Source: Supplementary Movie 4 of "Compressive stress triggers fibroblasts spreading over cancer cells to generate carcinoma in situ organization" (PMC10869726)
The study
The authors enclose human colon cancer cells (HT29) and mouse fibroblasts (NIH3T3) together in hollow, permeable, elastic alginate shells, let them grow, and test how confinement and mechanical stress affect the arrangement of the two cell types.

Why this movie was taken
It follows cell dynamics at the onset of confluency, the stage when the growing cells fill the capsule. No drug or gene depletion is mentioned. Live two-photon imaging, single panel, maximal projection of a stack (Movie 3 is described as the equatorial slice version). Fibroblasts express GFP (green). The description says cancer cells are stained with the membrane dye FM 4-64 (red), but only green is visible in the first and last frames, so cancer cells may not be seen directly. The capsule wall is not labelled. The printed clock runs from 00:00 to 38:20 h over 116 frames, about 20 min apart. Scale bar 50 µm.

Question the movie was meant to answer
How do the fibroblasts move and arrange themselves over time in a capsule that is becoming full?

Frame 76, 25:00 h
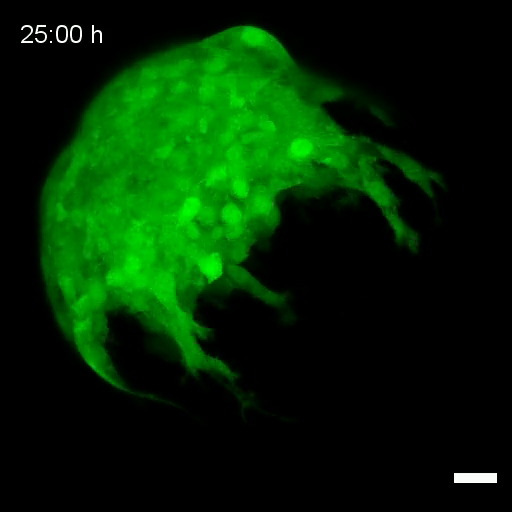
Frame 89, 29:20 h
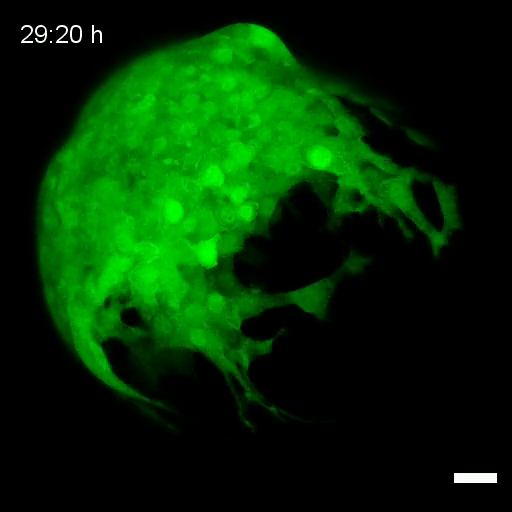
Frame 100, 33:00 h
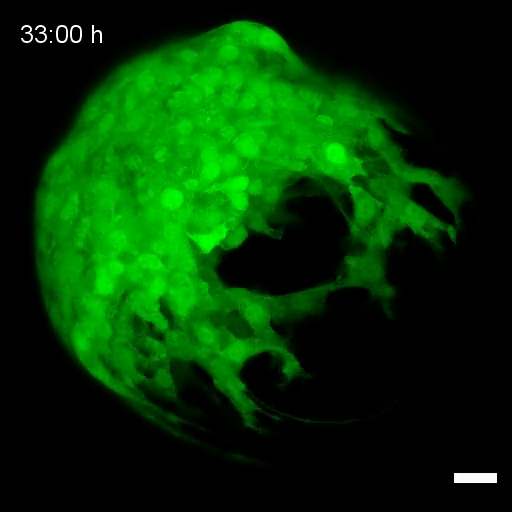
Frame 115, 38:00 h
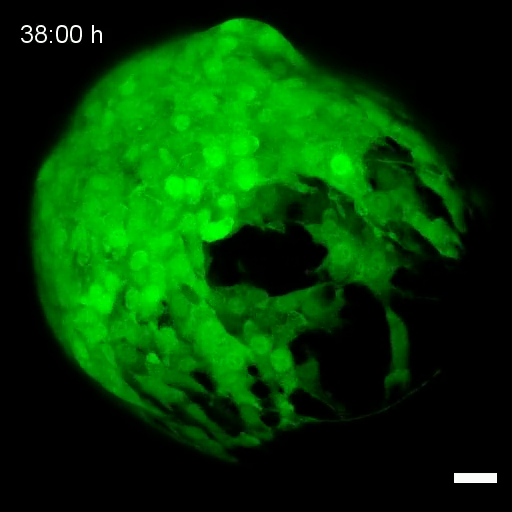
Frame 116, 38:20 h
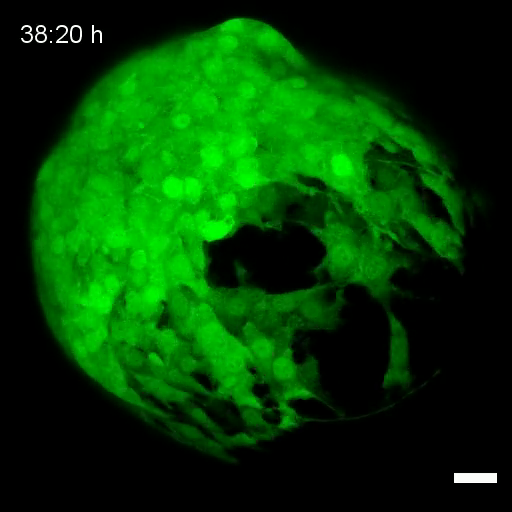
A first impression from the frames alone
A very long, hair-thin arc persists for about 8 h while other arms turn over. Seen: a thin curved thread appears by 30:40, extends most in the first few hours, then its tip slows. It stays narrow and smoothly curved to 38:20, with possibly uneven, bead-like brightness. Neighbouring arms fork, refill or retract in the same period, yet no body visibly moves into this one. Inference: it may be a pioneer process following a hidden line, such as deposited matrix, a groove between HT29 cells or the curved wall above or below the equator. It may instead be the visible edge of a very thin lamella.

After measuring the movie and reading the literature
A long, hair-thin fibroblast process meets other arms
In one capsule, one fibroblast thread a few micrometres wide grew unevenly to about 200 µm along a nearly fixed curve over the cancer cells, its base then thickened, and two neighbouring arms grew to meet it in projection.

The tests that would settle this are missing: there is no depth information, and no wall, matrix or membrane label where the thread lies. What follows rests on one thread in one capsule.

As the capsule fills, fibroblasts spread over the HT29 mass in branching arms. One arm ends in a thread a few micrometres wide, near the movie's resolution, reaching about 200 µm along a smooth curve. It is real: it has a free tip on an empty background and was the longest thin structure found in six sampled frames.

The first description needs correcting. The thread begins by 25:00-25:20 h, about five hours earlier than stated, and lasts about 13 h. Its tip does not simply slow. It waits about three hours, advances unevenly, makes a late advance and stops after 36:40 h; how many separate bursts there are depends on the brightness cut-off. Material does enter the base, where signal rises about fivefold and a tapered trunk advances. Only the distal part stays bare.

Two neighbouring arms also grow to the thread, from 29 and 65 µm away, and meet it in projection at about 37:00-37:40 h without visibly crossing. The thread then shifts 1-3 µm towards them along part of its length, even when measured on the far side; it does not shift further along, and tissue elsewhere hardly moves. This fits mechanical joining, but it is one event, and local tissue motion at that depth cannot be excluded.

Most likely this is a long process of a leading fibroblast, followed at its base by a cell body. Movie 3, the same capsule at its equator, has no thread there, so it lies at another depth. A sheet edge is less likely, since it starts as a growing spike with dark sides, though the clipped display could hide a faint sheet. Several cells end to end cannot be ruled out. Whether a hidden line guides it is untested.

The paper describes chains of fibroblasts between shell and tumour. More tellingly, its Suppl. Fig. 1a shows patient fibroblasts in such capsules as long, curved, tapering, partly forked forms, which the text calls needle-like. Those are broader and fixed, but the shape is therefore familiar in this system. Long fibroblast processes are also known in collagen (PMC6342997). What remains new is a short time course: one thread filling from its base and meeting two arms. It deserves a look in the original stacks, not more.

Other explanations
1. Edge of a very thin lamella or folded sheet (about 12%). For: projection brightens edges; floor clipped to 0. Against: begins as a free spike that lengthens at its tip; both sides read 0.
2. Several slender cells end to end (about 10%). For: the paper describes chains. Against: no swelling in the distal part.
3. Projection, splice or stack-end artefact (about 5%). Against: growth continues normally across the 87/88 near-repeat; poor fit to a constant-depth contour.
4. Retraction fibre left by a departed cell (about 3%). Against: the tip grows outward and no cell is seen ahead.
Separate question, what guides it: a hidden line (groove, wall wedge or matrix fibre), about 35%, untested. For: stable curve; 2 of 2 arms seen to reach it did not cross in the remaining 80 min or less. Against: they may simply touch the thread; there is no label at that depth; the thread is neither concentric with the rim nor at a constant distance from it (55 to 28 µm).

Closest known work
NEAREST: PMC10869726 (opened; source): chain migration, and long curved needle-like CAFs in Suppl. Fig. 1a. Left as new: only the time course of one NIH3T3 thread and two arms meeting it.
PMC6342997 (opened, passages): extremely elongated fibroblast protrusions from mixed spheroids in collagen. Differs: gel, and cancer cells travel on them.
PMC4799373 (opened, passages): NIH-3T3 cells move along a gap edge and lay fibronectin that others use. Differs: whole cells, matrix actually seen.
PMC7374753 (opened, passages): thin fibroblast 'twines' attach and fill into sheets. Differs: 5-35 µm long, far faster.
Abstract only: PMC10605924, PMC6162274, PMC9030013.

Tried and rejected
First tracing script failed on a library argument; rewritten. Firm count of three bursts: withdrawn, as it depends on the brightness threshold. Arm signal contaminating the sideways shift: re-measured on the far flank; the shift remains at x=325-385 but is absent at x=395, so it is local and could also be tissue motion at that unseen depth. Slice-edge contour: poor fit. Strictly rim-parallel path: rejected. Groove search: impossible, since Movie 3's red plane does not contain the thread. Retraction fibre: rejected by outward tip growth. Beading: not pursued. Seven literature searches gave no report of such a thread filmed in an encapsulated co-culture.

